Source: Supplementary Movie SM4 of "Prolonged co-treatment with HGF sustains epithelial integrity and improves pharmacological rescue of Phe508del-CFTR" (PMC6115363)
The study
The authors grow CFBE human bronchial epithelial cells expressing Phe508del-CFTR as polarized monolayers on filters, and test how hepatocyte growth factor (HGF) affects channel function when given with the corrector VX-809 and the potentiator VX-770.

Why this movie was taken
It is one of five representative recordings (SM1 to SM5) of a CFTR activity assay. Cells stably express a halide-sensitive YFP (green), which is dimmed by iodide entering the cell. Pre-treatments were 48 h DMSO or VX-809, with or without HGF for the last 24 h. Iodide and forskolin were added to the apical side, with or without VX-770 and the CFTR inhibitor inh172. Which condition SM4 shows is not stated; by order it may be VX-809 plus HGF with acute VX-770, but this is unsure. Single panel: live confocal XZ (side-view) images, 10x objective. The printed clock runs 00:00 to 01:59 (read as min:s; 120 frames, about 1 s apart). The protocol is 10 s of baseline, then rapid iodide addition and 110 s of recording. Scale bar length not given.

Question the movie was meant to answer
Does YFP fluorescence change over the recording, and if so when, how fast and how much?

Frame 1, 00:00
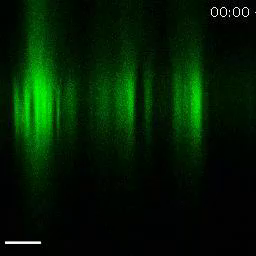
These bronchial epithelial cells form a polarized sheet on a filter, seen from the side, and carry Phe508del-CFTR, a misfolded anion channel that is mostly degraded before it reaches the surface. In other work, VX-809 helps some of it fold and reach the apical membrane, HGF may stabilise it there, forskolin raises cAMP so that PKA phosphorylates it, and VX-770 makes the phosphorylated channel open more often. Iodide passes through open CFTR and quenches the cytosolic halide-sensitive YFP, so the speed of dimming will report how much anion conductance the apical membrane has. Other anion pathways can also admit iodide, which is why inh172 is used as a control.

At 00:00, within the 10 s baseline, the cells have not yet met iodide and their YFP should be unquenched. Several cells or small groups glow strongly, with dim neighbours between them; this probably reflects uneven reporter expression rather than differences in CFTR activity, since no iodide has been added. The signal is greatest in one common band, the level of the monolayer; its tall columns come largely from the 10x objective's poor axial resolution, so cell height and apical versus basal membranes cannot be read. Each cell's brightness now is its own reference for any later loss.

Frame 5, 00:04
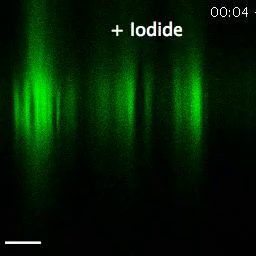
The cells show no large YFP loss by 00:04, so no clear quench has begun; the same cells stay bright beside the same dim neighbours, and none shifts. This steadiness is weaker evidence than it looks, because the baseline repeats images: 00:00 and 00:02 are the same picture, and 00:03 and 00:04 nearly so. The later picture is about 4% dimmer in the brightest group and unchanged in the intermediate group. Slow bleaching or a very early loss therefore cannot be excluded, and the starting brightness is known only to within a few percent.

The iodide label appears at 00:04, earlier than the stated 10 s baseline, so the true baseline was probably cut short or the label anticipates the addition. Iodide must mix into the apical fluid, cross the membrane and build up in the cytosol before it quenches YFP. Whether there is a further wait depends on forskolin. If it arrives with iodide, cAMP and PKA need seconds to minutes. A later description of this assay instead stimulates the cells for 30 minutes beforehand (PMC8727755), which would leave the channels already phosphorylated.

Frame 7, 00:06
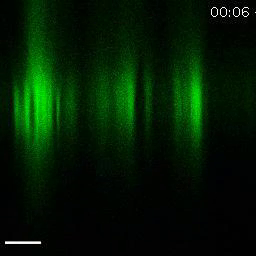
The cells have probably begun to take up iodide, because their YFP falls within two seconds of the iodide label appearing. Between 00:04 and 00:06 the brightest group loses about 6% and the bright edge of the intermediate group about 5%. The weaker cell beside the strong single cell loses a similar share, while the single cell itself loses only about 2%. The sheet stays in place, so fluid addition or a focus shift is an unlikely cause.

The label has gone after two seconds and the fall begins beside it, so it probably marks the moment of addition, despite the stated 10 s baseline. A start this prompt implies that iodide reached the apical surface quickly and found anion channels already able to conduct. It would fit CFTR phosphorylated before the addition, as in the later protocol, better than forskolin acting from zero now. A resting conductance of another kind could do the same. The few independent baseline pictures leave room for a small part of this loss to be older.

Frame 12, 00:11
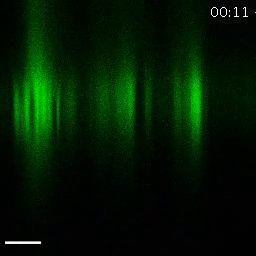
The cells are taking up iodide at a brisk rate. Between 00:06 and 00:11 YFP falls from about 92% to 82% of its starting level in the brightest group, and from about 94% to 84% at the bright edge of the intermediate group. The weaker cell beside the strong single cell is down to about 78%. The single cell lags at about 93%, and the weak cells next to the intermediate group have lost only a few percent. The whole sheet dims steadily at roughly 1.3% per second, with no new step at 00:10 when the stated baseline would end.

If this sensor binds iodide with a constant near 1.9 mM, as the related H148Q/I152L form does (PMC7864054), an 18% loss means only about 0.4 mM iodide in the cytosol. The apical conductance is thus clearly open, though iodide is still far from filling the cells. The sheet has not moved, and the loss differs strongly between neighbours. A focus shift or uniform bleaching therefore explains it poorly, but the frames do not show whether CFTR is the route.

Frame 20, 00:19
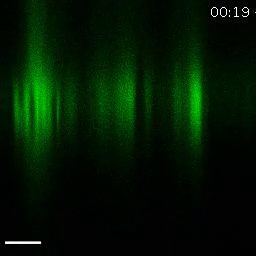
The cells go on taking up iodide, now more slowly than in the first seconds. Between 00:11 and 00:19 the brightest group falls from about 82% to 73% of its starting YFP, and the bright edge of the intermediate group from about 84% to 75%, so the edge stands out less. Their weaker neighbours lose signal in similar proportion. The strong single cell drops from about 93% to 90%. The rate in the brightest group has halved, from over 2% per second just after addition to about 1.2%.

Part of this slowing belongs to the reporter, because each further rise in iodide quenches less YFP that remains. The rest suggests that net entry itself is easing, as iodide builds up in the cytosol or chloride becomes scarcer to exchange for it. A fall fastest at the start is what channels open from the moment of addition would give. Channels recruited gradually by forskolin should have produced an accelerating loss instead. The companion recordings dim by only about 1 to 6% between 00:06 and 00:19, against about 13% across this sheet, so bleaching is probably a small contributor if they were imaged alike.

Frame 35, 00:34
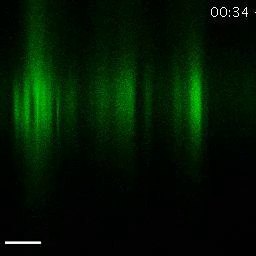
The cells are still accumulating iodide, but the fast phase is passing. Between 00:19 and 00:34 the brightest group falls from about 73% to 67% of its starting YFP. The intermediate group falls from about 83% to 73%, and its once bright edge to about 63%. The strong single cell falls too, from about 90% to 82%, so it is responding later than the others and is not unresponsive. The weak cells next to the intermediate group also lose about nine points.

The cells are thus moving on different timetables. The brightest group does most of its quenching in the first 20 seconds, while the single cell keeps a nearly constant slow rate. Channel number, opening or chloride exit probably differs between cells, although light spreading from neighbours blurs them. There is still no late acceleration that would mark forskolin starting to act. In other cells, forskolin alone did not raise iodide entry through temperature-rescued Phe508del-CFTR until VX-770 was added (PMC7864054), so a response of this speed would fit potentiated channels. It does not identify the treatment.

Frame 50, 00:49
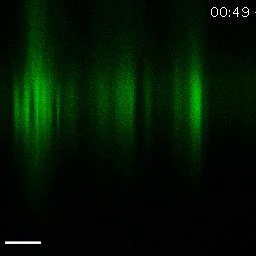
The cells now take up iodide slowly, having already lost a good part of their YFP signal. From 00:34 to 00:49 the brightest group falls from about 67% to 64% of its start and the intermediate group from about 73% to 70%. The strong single cell drops from about 82% to 78%, and the weak cells beside the intermediate group from about 84% to 77%, so the late responders are now losing signal at least as fast as the early ones. The weaker cell beside the single cell has nearly levelled off at about 60%. No cell shows a sudden drop.

The amount left gives a rough measure of iodide. If the sensor is half-quenched near 1.9 mM, as its close relative is (PMC7864054), the brightest group's cytosol holds only about 1 mM. Net entry has therefore slowed well below its initial rate, even allowing for the reporter's diminishing response. Slower chloride exit, or iodide leaving across the basolateral membrane, could both account for that without any channel closing. Bleaching may add a little to this shallow part.

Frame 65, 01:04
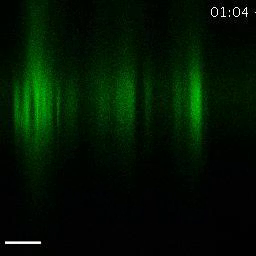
The cells continue to gain iodide slowly a minute after its probable addition. From 00:49 to 01:04 the brightest group loses only one or two points of its starting YFP, to about 63%. The intermediate group and the strong single cell each lose about three, reaching 67% and 76%. The weaker cell beside the single cell stays near 59%, so the earliest responder has essentially levelled off while its slower neighbour still dims. No cell shows a late, steep fall.

This ordering argues against uniform bleaching as the main cause, since bleaching should remove a similar fraction from all cells at once. It fits cells filling with iodide at different speeds. The brightness of the single cell is not clipped at the display limit, so its slower loss is real and no early fall is hidden. A second wave of CFTR opening from delayed forskolin action is also not seen. The sheet's main response came early, which remains compatible with channels already active when iodide arrived.

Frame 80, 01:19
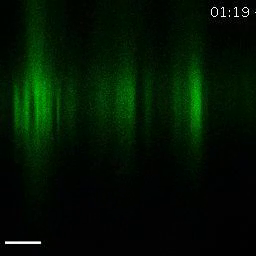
The cells that began brightest are still losing YFP, about 75 seconds after the probable iodide addition. From 01:04 to 01:19 the brightest group falls from about 63% to 59% of its start and the strong single cell from about 76% to 72%. The intermediate group and its weaker neighbours lose two to three points. The weaker cell beside the single cell stays level near 59%. The changes are small and smooth, with no sudden drop.

An opposing membrane potential alone cannot explain why entry has become so slow. With about 100 mM apical iodide, as in a later description of this assay (PMC8727755), even −60 mV would allow roughly 10 mM in the cytosol at equilibrium. That would quench a sensor with a 1.9 mM constant by more than 80%. The cells are therefore probably held short of equilibrium, by slow chloride exit, by iodide leaving across the basolateral side or by limited apical conductance. Some light that cannot be quenched would also leave a floor. Slow bleaching may contribute to the remaining decline.

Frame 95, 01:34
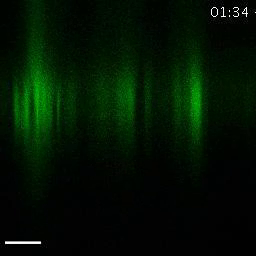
The cells are close to a balance, with only a little further quench between 01:19 and 01:34. The brightest group goes from about 59% to 58% of its starting YFP, the intermediate group from about 65% to 63% and the strong single cell from about 72% to 69%. These are small losses, but they are steady and exceed the flicker. The weaker cell beside the single cell does not change.

Most of the loss therefore lies in the first half of the recording, and what continues is mainly in the late-responding single cell. The remaining YFP does not mean that little iodide entered at first, because the early fall was fast. It means that net gain has become small before iodide reached a level that quenches most of the reporter. Poor mixing at the apical surface is an unlikely explanation for the whole curve, since the fall began promptly and then slowed, whereas slow delivery by diffusion should make it start late and speed up. A final step making the cells permeable to iodide would show how much quench was still possible, but none is visible here.

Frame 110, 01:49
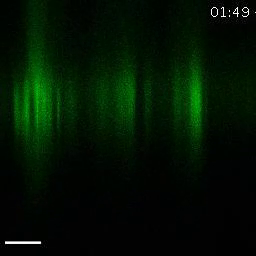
The cells have nearly stopped gaining iodide between 01:34 and 01:49. The brightest group loses about one point of its starting YFP, to about 56%, the intermediate group about two, to 61%, and the strong single cell about one, to 68 or 69%. Their weaker neighbours hardly change, and none shows a late fall.

The response has slowed from more than 2% per second in the brightest group just after addition to less than 0.1% per second. Bleaching at a constant rate could account for this faint tail, but not for the steep early part. The cells may have reached a steady state in which iodide leaves across the basolateral membrane about as fast as it enters apically. Chloride available for exchange may also have run down, or channel activity may have declined. The tail says little about how many channels opened at the start; the initial slope is the better guide to apical conductance. The frames cannot separate these causes, or show how much of the flow passes through CFTR.

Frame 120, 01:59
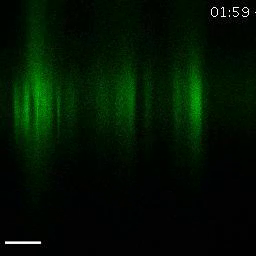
The cells end the recording near a plateau, with a large share of their YFP quenched. Between 01:49 and 01:59 the brightest and intermediate groups change by less than half a point and the strong single cell by one or two. At the end the brightest group keeps about 56% of its starting signal, the intermediate group about 60% and the single cell about 67%. Across the sheet roughly a third of the signal is gone.

The whole course is a prompt fall beside the iodide label, a slowing decline through the first minute and a faint tail. If the sensor's constant is near 1.9 mM, the brightest group finishes with roughly 1.5 mM cytosolic iodide. The simplest reading is an apical anion conductance already active when iodide arrived, followed by a balance between entry, chloride loss and basolateral exit. This is a strong response beside the companion recordings, which end with losses of about 3 to 20%. It is the kind expected if rescued, potentiated Phe508del-CFTR carries the current, and an untreated or fully inh172-blocked sheet would be expected to dim less. The treatment is still not shown, and some bleaching remains possible.

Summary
These bronchial cells carry iodide through open apical anion channels, and cytosolic iodide quenches their YFP, so dimming reports net entry. In other work, VX-809 brings some Phe508del-CFTR to the surface, forskolin activates it through PKA, and VX-770 increases its opening; in one study forskolin alone did not reveal temperature-rescued channels until VX-770 was added (PMC7864054).

YFP falls promptly from about 00:05, beside the iodide label at 00:04. The brightest group is at about 82% of its start by 00:11, 73% by 00:19, 64% by 00:49 and 56% at the end. Its rate drops from over 2% per second to less than 0.1%. A fall fastest at the start fits channels already active when iodide arrived, and a later description of this assay gives forskolin 30 minutes beforehand (PMC8727755). The slow tail probably reflects a balance of iodide entry, chloride loss and basolateral exit. The sheet does not move. The companion recordings lose only about 3 to 20%, so bleaching is probably a small part if they were imaged alike.

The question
Yes, YFP falls. The decline is clear by 00:06, steepest until about 00:10 and mostly complete by 00:49, then nearly flat after 01:34. By the end the sheet as a whole has lost about 35%, the brightest group 44%, the intermediate group 40% and the strong single cell 33%. Display saturation is not a concern.

The exact start is less certain. The five baseline frames hold repeated images (00:00 and 00:02 are the same, 00:03 and 00:04 nearly so), so they give little evidence of stability, and the label comes before the stated 10 s. The movie does not show that CFTR carries the iodide or which treatment was given. This is the largest and fastest response of the five recordings, which fits the tentative assignment to VX-809 and HGF with acute VX-770. SM5 dims least, as expected if it is the inh172 control, but that assignment too rests on order.

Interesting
First, neighbouring cells quench on different timetables. A weaker cell beside the strong single cell completes half of its own loss by about 00:10, the brightest group by about 00:15, the single cell only by about 00:32. Surface CFTR, chloride exit or cell volume may vary. Confidence is moderate: the differences exceed noise and are not due to saturation, but blur mixes neighbours. Per-cell traces in a flat view, followed by surface CFTR staining, would test it.

Second, quenching slows while much reporter remains. With a sensor constant near 1.9 mM, the brightest group ends near 1.5 mM iodide, well below the roughly 10 mM expected at equilibrium at −60 mV with 100 mM outside. Basolateral exit, chloride run-down or falling channel activity may hold it there, or some light may be unquenchable. Confidence is high for slowing, low for cause. Basolateral transport blockers and a final permeabilising step would separate these.

Third, this stable line expresses YFP very unevenly from the start, perhaps through clonal drift or silencing. Confidence is fairly high for uneven signal, moderate for expression as its cause. Flow cytometry, recloning and a second cytosolic marker would test it, and show whether strong expressors represent the sheet's transport.

